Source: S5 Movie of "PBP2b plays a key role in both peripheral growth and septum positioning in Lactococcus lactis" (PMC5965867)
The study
The authors study how the ovoid bacterium Lactococcus lactis coordinates cell elongation and cell division, and what the peptidoglycan-synthesising enzyme PBP2b does in this. They use fluorescent fusions, mutants, beta-lactam antibiotics and light and electron microscopy.

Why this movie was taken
L. lactis grown with a low dose of methicillin (1 µg/ml) forms filaments. Such filaments were moved to a methicillin-free agar pad and followed by time-lapse. The strain is NZ3900 carrying plasmid pGIBLD031, which expresses the division protein FtsZ fused to the yellow fluorescent protein Venus from a nisin-inducible promoter. This file is the phase-contrast channel only: a single panel, bacteria dark on a grey background, no fluorescence visible; the FtsZ-Venus signal is in a companion movie. The methods give one picture every 10 min for 90-120 min for FtsZ-Venus time-lapses, but it is unsure that this applies here, and the file contains many repeated frames. No clock or scale bar is seen in the first and last frames.

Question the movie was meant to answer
After methicillin is removed, how do the length and shape of a filament change over time, and where and in what order, if at all, do division sites appear?

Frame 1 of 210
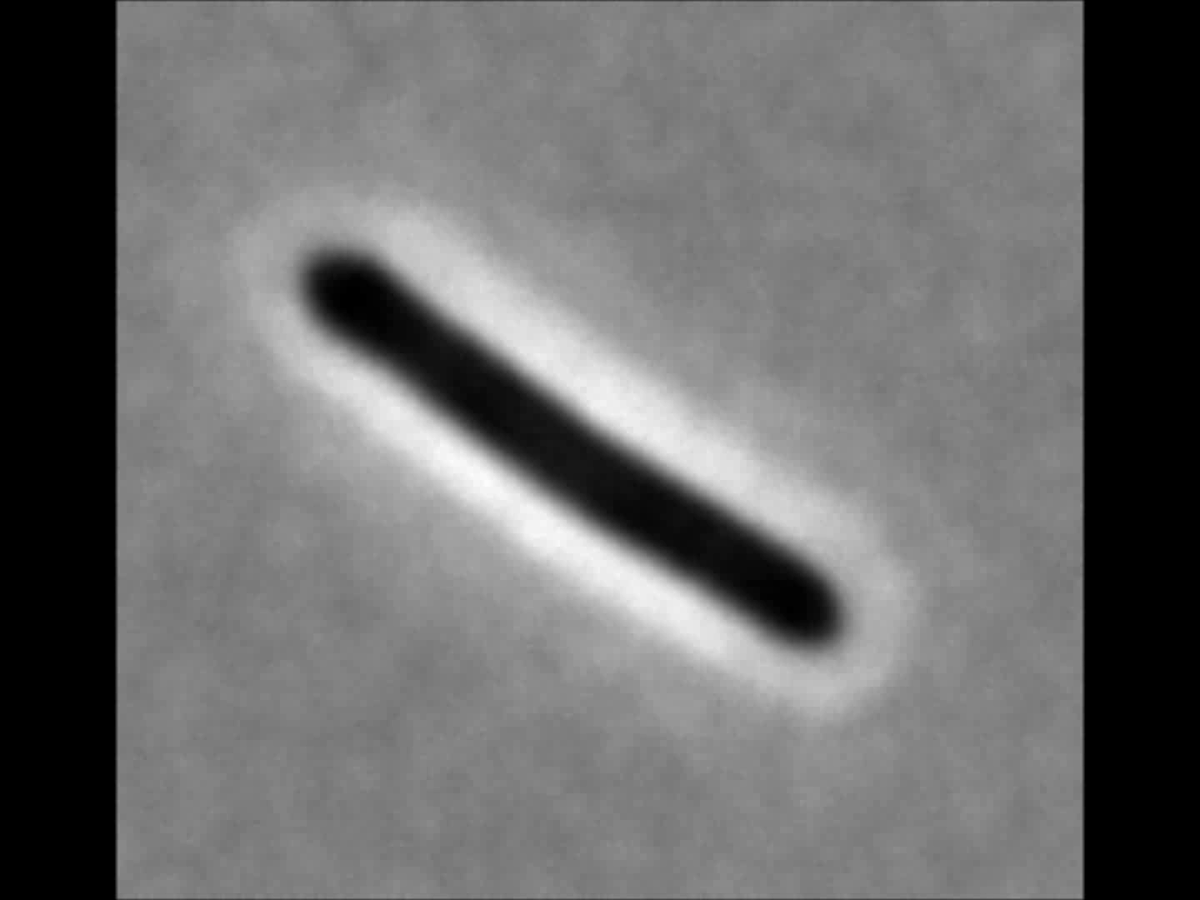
This is a single *Lactococcus lactis* filament, a cell that has kept elongating while its division was blocked. Normally this bacterium is a short ovoid. FtsZ assembles a ring at midcell, and peptidoglycan synthases recruited there build both the peripheral wall, which lengthens the cell, and the septum, which splits it. PBP2b is tied to peripheral synthesis, while PBP2x, in the related pneumococcus, serves the septum and is the main target of low methicillin (PMC6386697). Here too the drug probably acylates the septal transpeptidase first, leaving peripheral synthesis running. Because that bond is covalent, recovery probably needs freshly made enzyme as well as removal of the drug. The experiment asks whether the filament, now without methicillin, resumes division, and where.

At the start, the cell is about eight to nine times longer than wide, with nearly parallel sides and two rounded poles. The near-constant width suggests that wall was added along the length without ballooning, and the dense, dark cytoplasm argues against lysis. I see no clear constriction or cross-wall, so septation has not visibly begun. Phase contrast cannot show FtsZ, but the companion FtsZ-Venus movie of this filament already has three bands, at midcell and about a fifth of the length from each pole. Division planes are therefore marked before any wall ingrowth is visible. The gentle curve may reflect slightly uneven wall growth or simply how the cell settled on the pad.

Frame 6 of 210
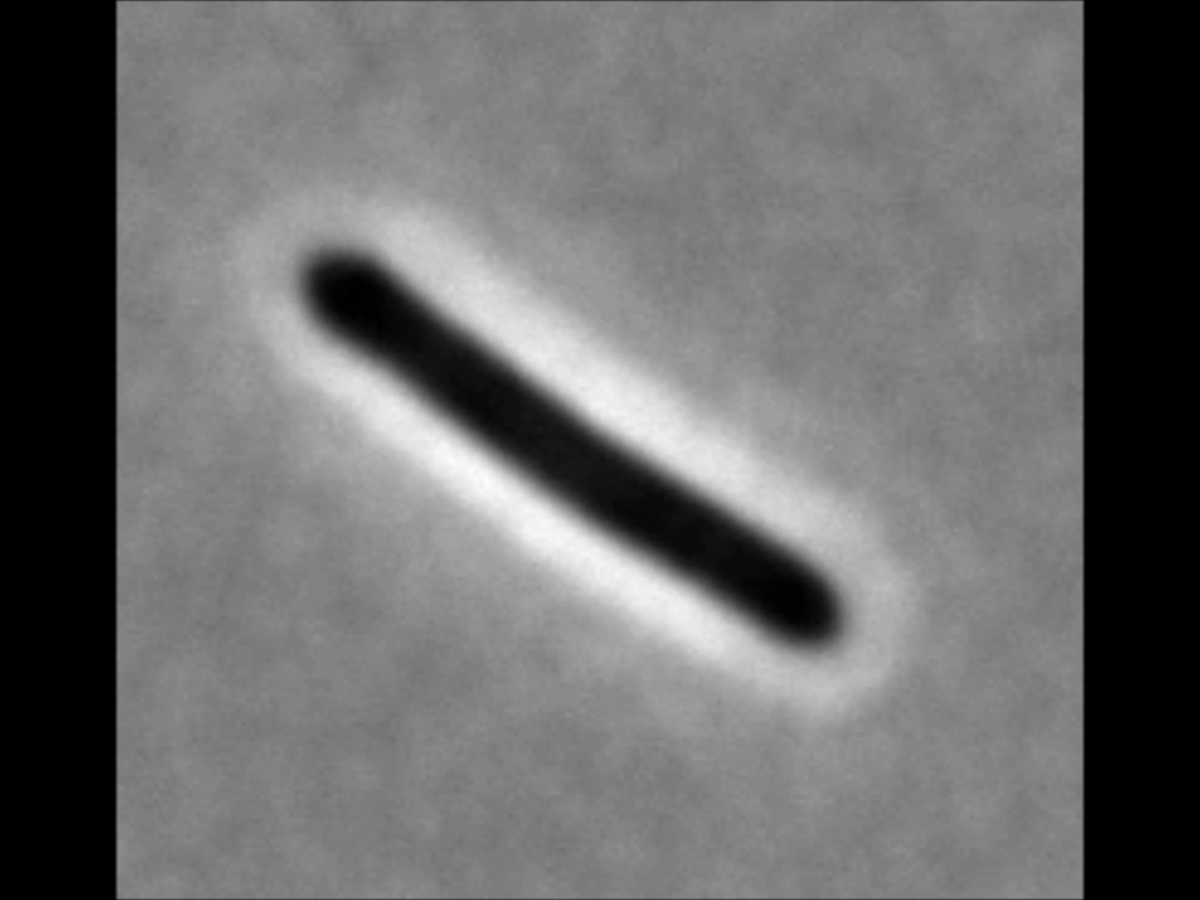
The filament has not visibly changed: its poles, length, width and gentle curve are all as they were, and no constriction has appeared along its sides. This probably says little about its physiology, because the file repeats many frames and these may all show a single exposure. The stillness therefore cannot be read as a growth arrest or as a lag while the cell replaces methicillin-blocked transpeptidase. It does give a stable baseline, an unindented, evenly wide cell, against which later elongation or the first inward growth of septal wall can be judged.

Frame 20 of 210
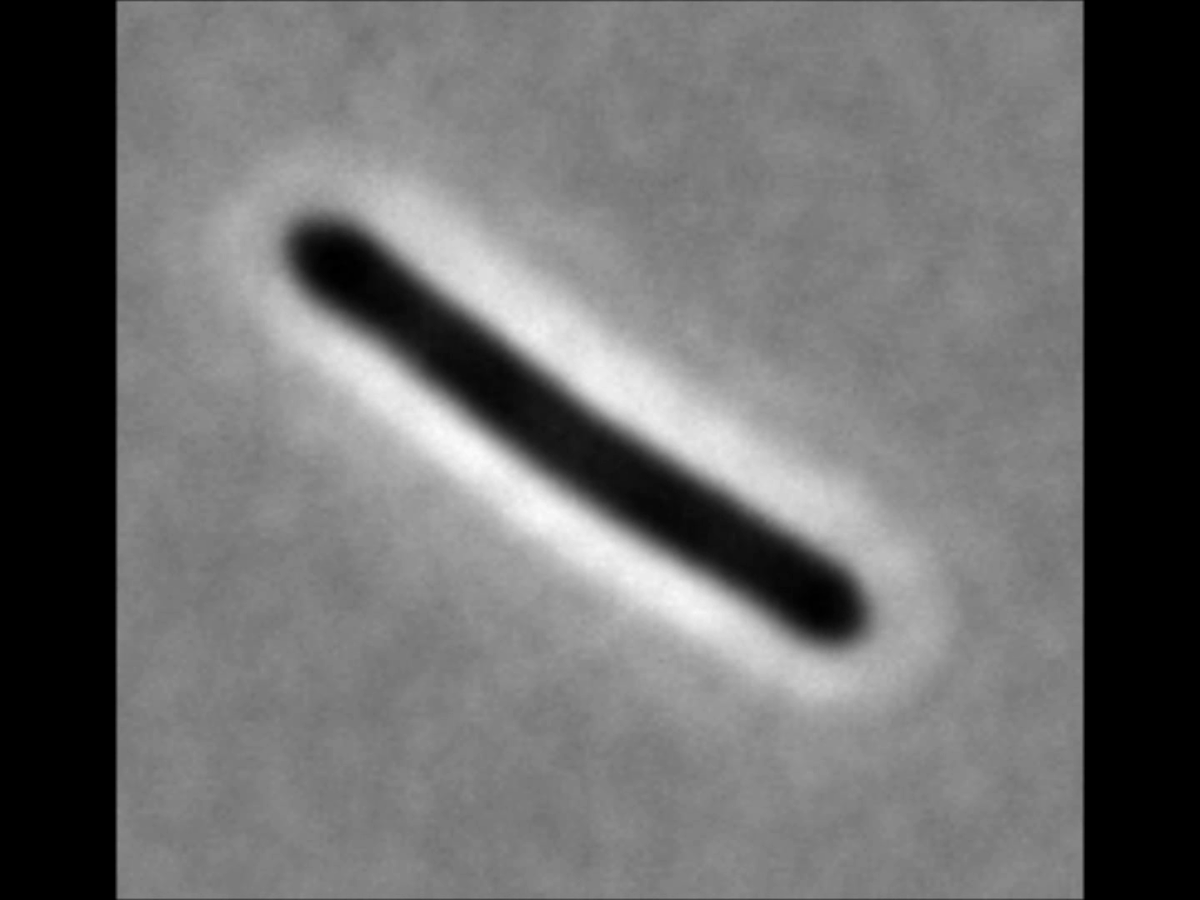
The filament is elongating without methicillin: its pole-to-pole length has increased by about 8%, while its width has barely changed and its sides remain almost parallel. The cell is therefore metabolically active and inserting peptidoglycan along its long axis, probably through the peripheral, PBP2b-linked machinery, with turgor stretching the wall as hydrolases open it. No paired notch has appeared, so elongation is visibly ahead of constriction. That would fit a septal transpeptidase still being replaced, although early septa or FtsZ rings could be hidden in phase contrast.

The poles have moved apart, but the cell has also shifted slightly and its wall carries no landmarks, so the growth zone cannot be placed. In ovococci, old poles are generally inert and new wall is added at internal zones. The length rose in one step after a still period, which supports my reading that the earlier stillness was a repeated exposure. If one step is 10 min, length would double in roughly 90 min.

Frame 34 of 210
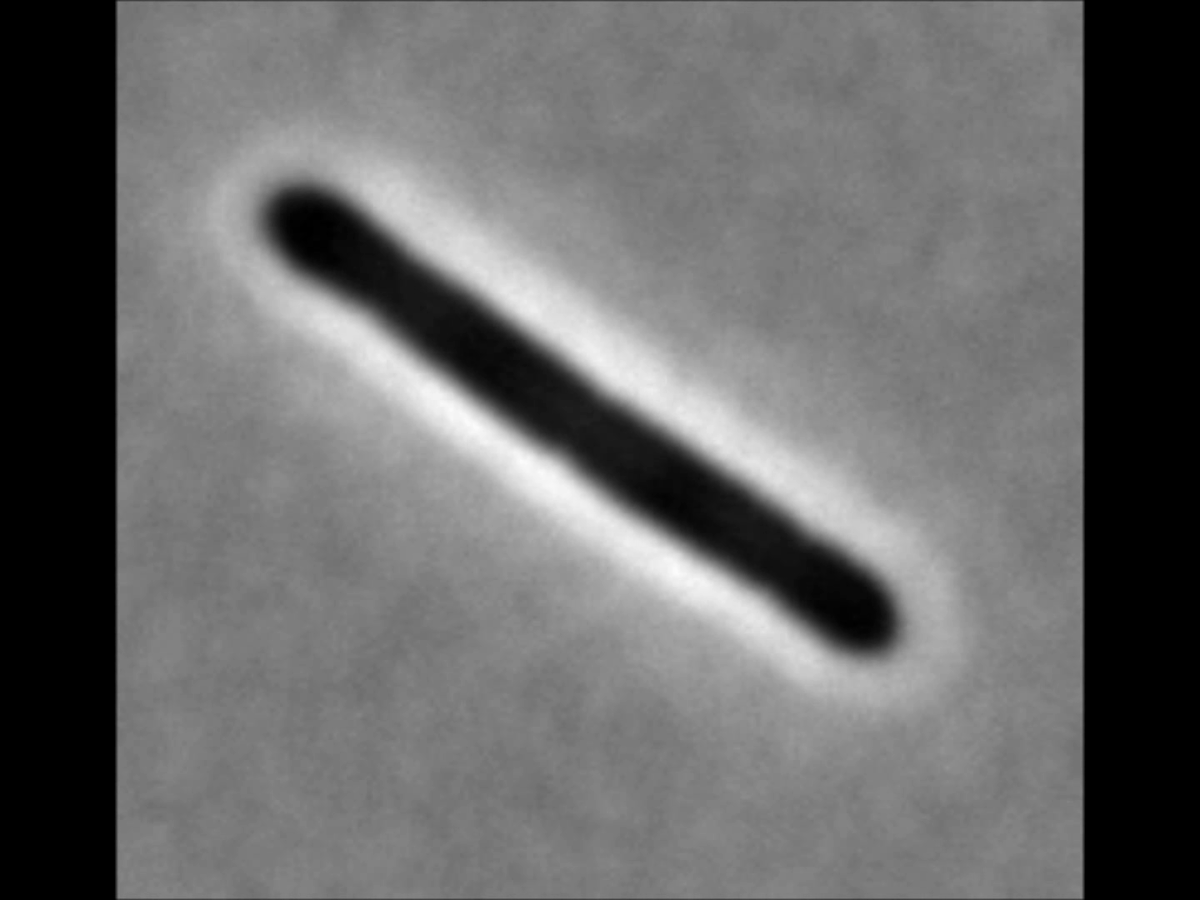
The filament keeps elongating and is now probably beginning to constrict. It has gained roughly another 10% in length at nearly constant width, again in one step, so peripheral wall synthesis continues at a similar or slightly higher rate per step.

The new feature is a set of very shallow paired indentations: one at midcell, where the cytoplasm also looks slightly paler, and one about two cell widths from each pole. Opposing notches suggest a ring of inward-directed wall synthesis, as expected if FtsZ rings are recruiting a septal transpeptidase that is active again. They appear together at this sampling, so their order is unresolved. They lie at the same relative positions as the three FtsZ-Venus bands that the companion movie shows from the first exposure, so FtsZ was waiting there and the restart lies downstream of it. That movie now also shows further FtsZ bands just inside the outer notches, where the outline is still smooth, so more planes are being marked than are constricting. The notches are faint enough to need confirmation by deepening.

The cell has also straightened, perhaps through uneven wall growth or a changed grip on the pad.

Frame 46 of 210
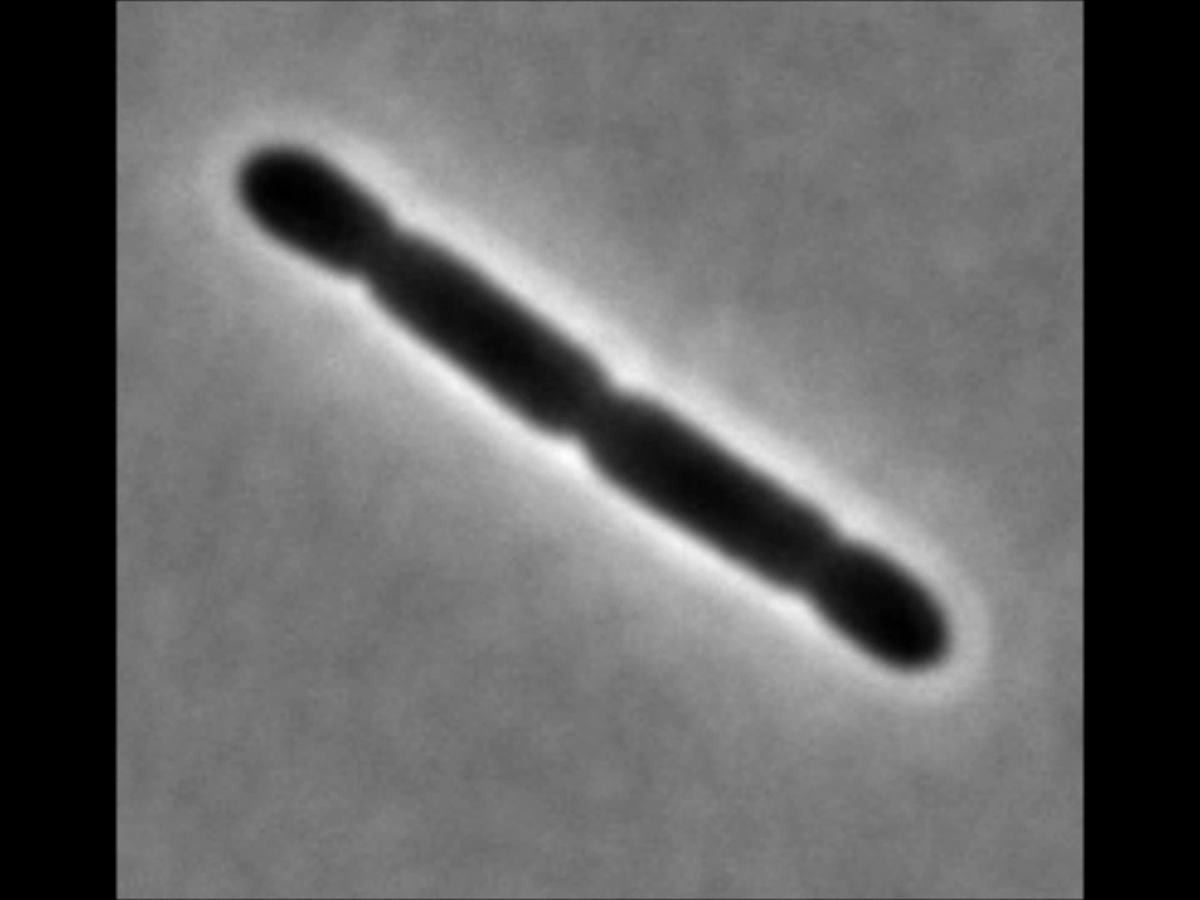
The filament is now dividing at three places at once, so septal wall synthesis has clearly resumed. The faint notches seen earlier have deepened into paired constrictions. Midcell and one outer site have narrowed to about two-thirds of the cell's width, while the other outer site is a little behind, at about three-quarters. A sharper focus may exaggerate the notches, but their pairing and persistence support real constriction. The necks still contain dark material, and phase contrast cannot show whether any cross-wall has closed.

Elongation continues, with length up about another 11%, so peripheral synthesis has not given way to septation. All four segments seem to have lengthened, which fits wall insertion near each site.

The two inner segments are nearly twice as long as the polar ones, so the outer sites lie closer to the poles than the quarter positions. Their relative positions have not changed since the notches appeared. If growth around midcell pushed them outward while the old poles stayed inert, it did so before recovery; alternatively, the longer segments hold sites that do not yet constrict. Near-synchrony suggests a shared release, probably replacement of the blocked septal enzyme at pre-marked planes.

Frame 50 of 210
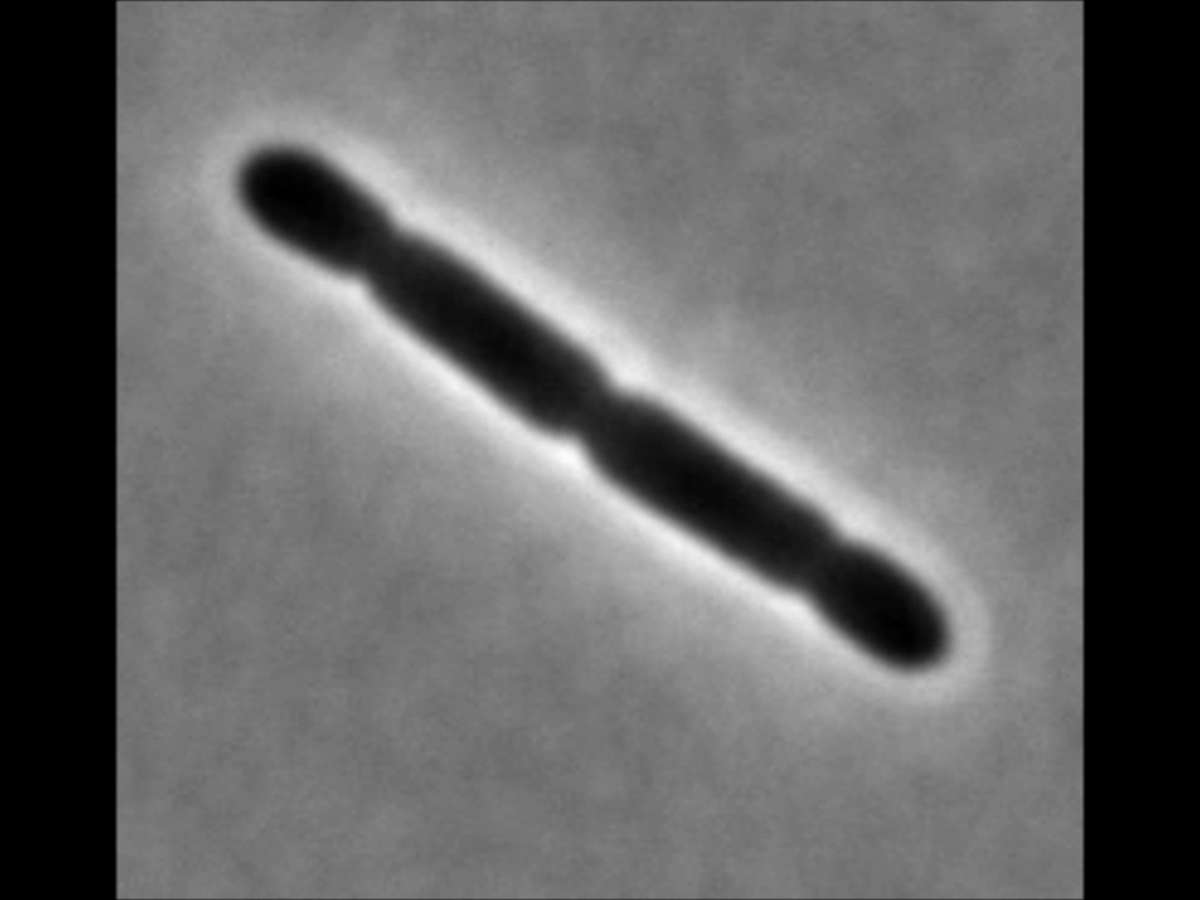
The filament has not visibly advanced. Its length, the depth of its three constrictions and the spacing between them are unchanged, and the two long inner segments still show no notch at their own centres. As during the first still stretch, this is most likely one exposure repeated, so it does not show that septal synthesis has paused or that the necks have stalled before closing.

The cell remains one chain of four segments with dark, continuous-looking material through each neck, and whether their cytoplasm is still shared cannot be told here. The next real exposure should separate the two explanations offered for the long inner segments: new central notches would mean that further division planes were still to be activated, whereas deepening of the existing three alone would favour displacement of the outer sites by growth around midcell.

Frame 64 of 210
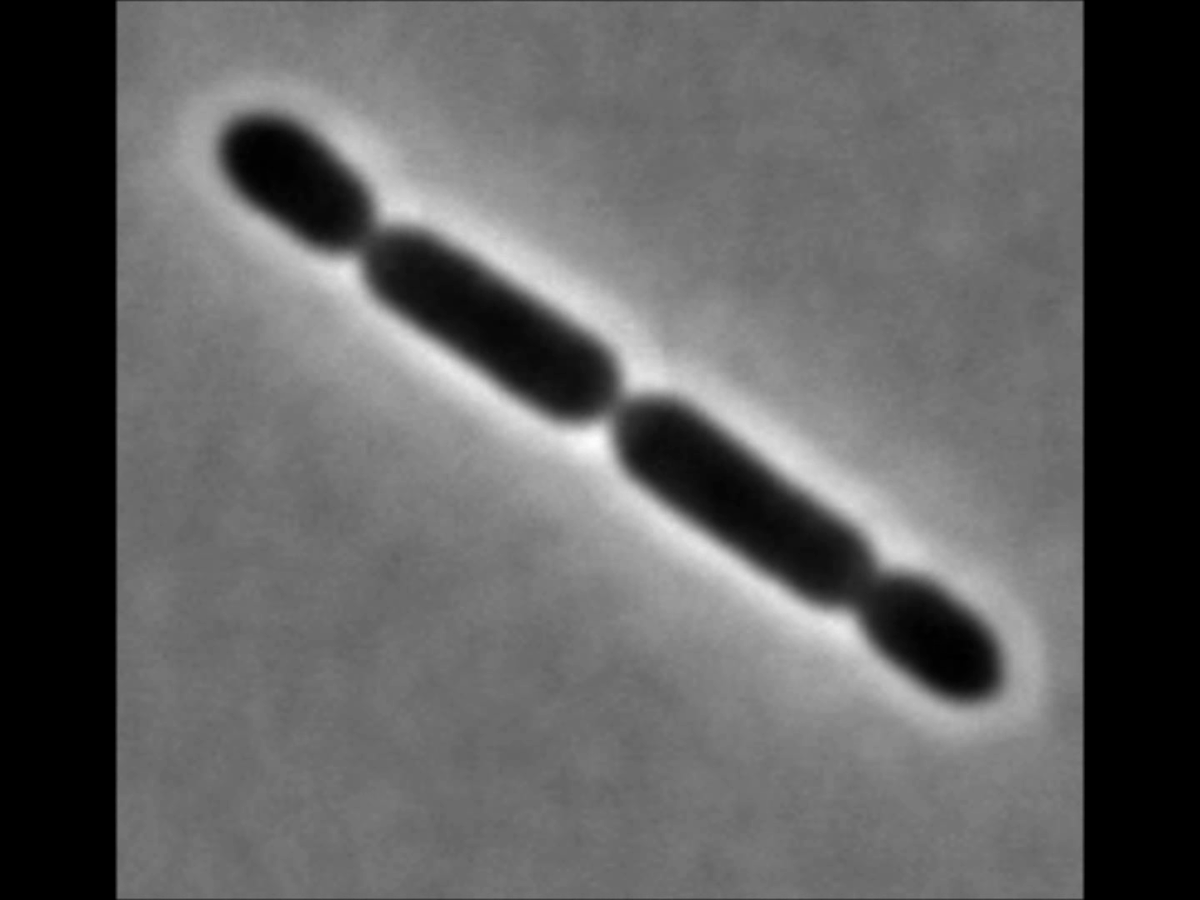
The filament is splitting into a chain of four cells as septal synthesis continues and, probably, hydrolases such as AcmA part the new cross-walls into poles. The midcell constriction and one outer constriction have narrowed to thin, paler necks flanked by rounded ends. The other outer site, already a little behind, has deepened less and still has a broad dark bridge, about half the cell's width. The sites therefore differ in progress, though they may have started together. Cytoplasm is probably separated at the thinnest necks, but phase contrast cannot prove septum closure, and the cells remain attached.

Total length has risen by about another 12% in one step, and all four segments lengthened, so elongation accompanies division.

The two inner cells remain nearly twice as long as the polar ones, with no convincing central notch. Because all segments grow in proportion, the outer sites have stayed just under a fifth of the length from each pole, so they are not being displaced during recovery. My earlier test was too strict: central notches appearing later could simply be the next division round.

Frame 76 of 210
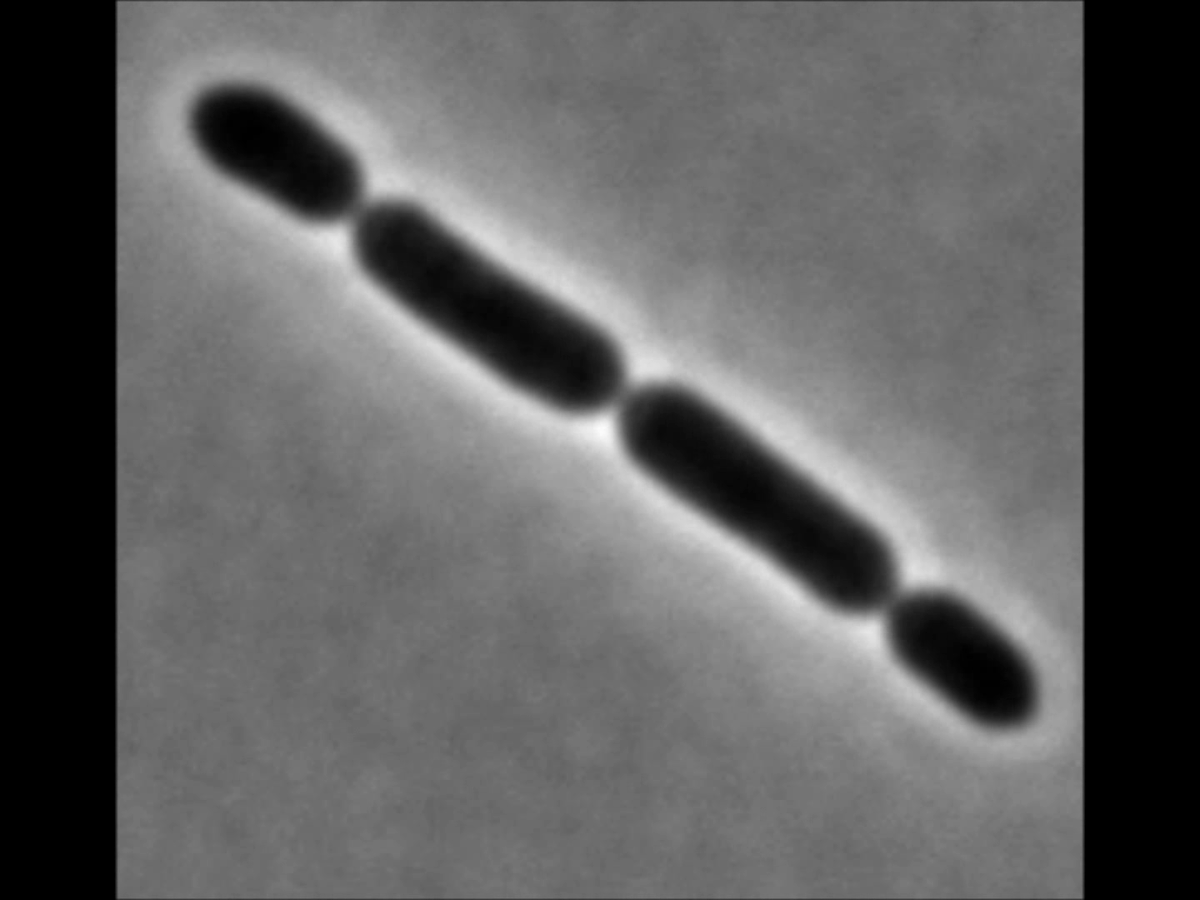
The last of the three division sites has caught up, so septal synthesis and cell-wall splitting have now shaped the filament into four distinct cells, still in a chain. The outer neck that had kept a broad dark bridge has narrowed to a thin, pale junction between two rounded new poles, much like the other two. Its delay was therefore about one step at most, which fits a nearly shared restart better than strictly sequential site use. The cytoplasms are probably separate now, though phase contrast cannot show septum closure, and the wall links persist.

All four cells lengthened at near-constant width, adding about 8 to 9% to the chain, so elongation continues. This is slightly less than the last step, but too small a difference to call slowing.

The inner cells remain nearly twice as long as the polar ones. Their sides show at most a very slight central waist, which must deepen before it counts as a new round of division.

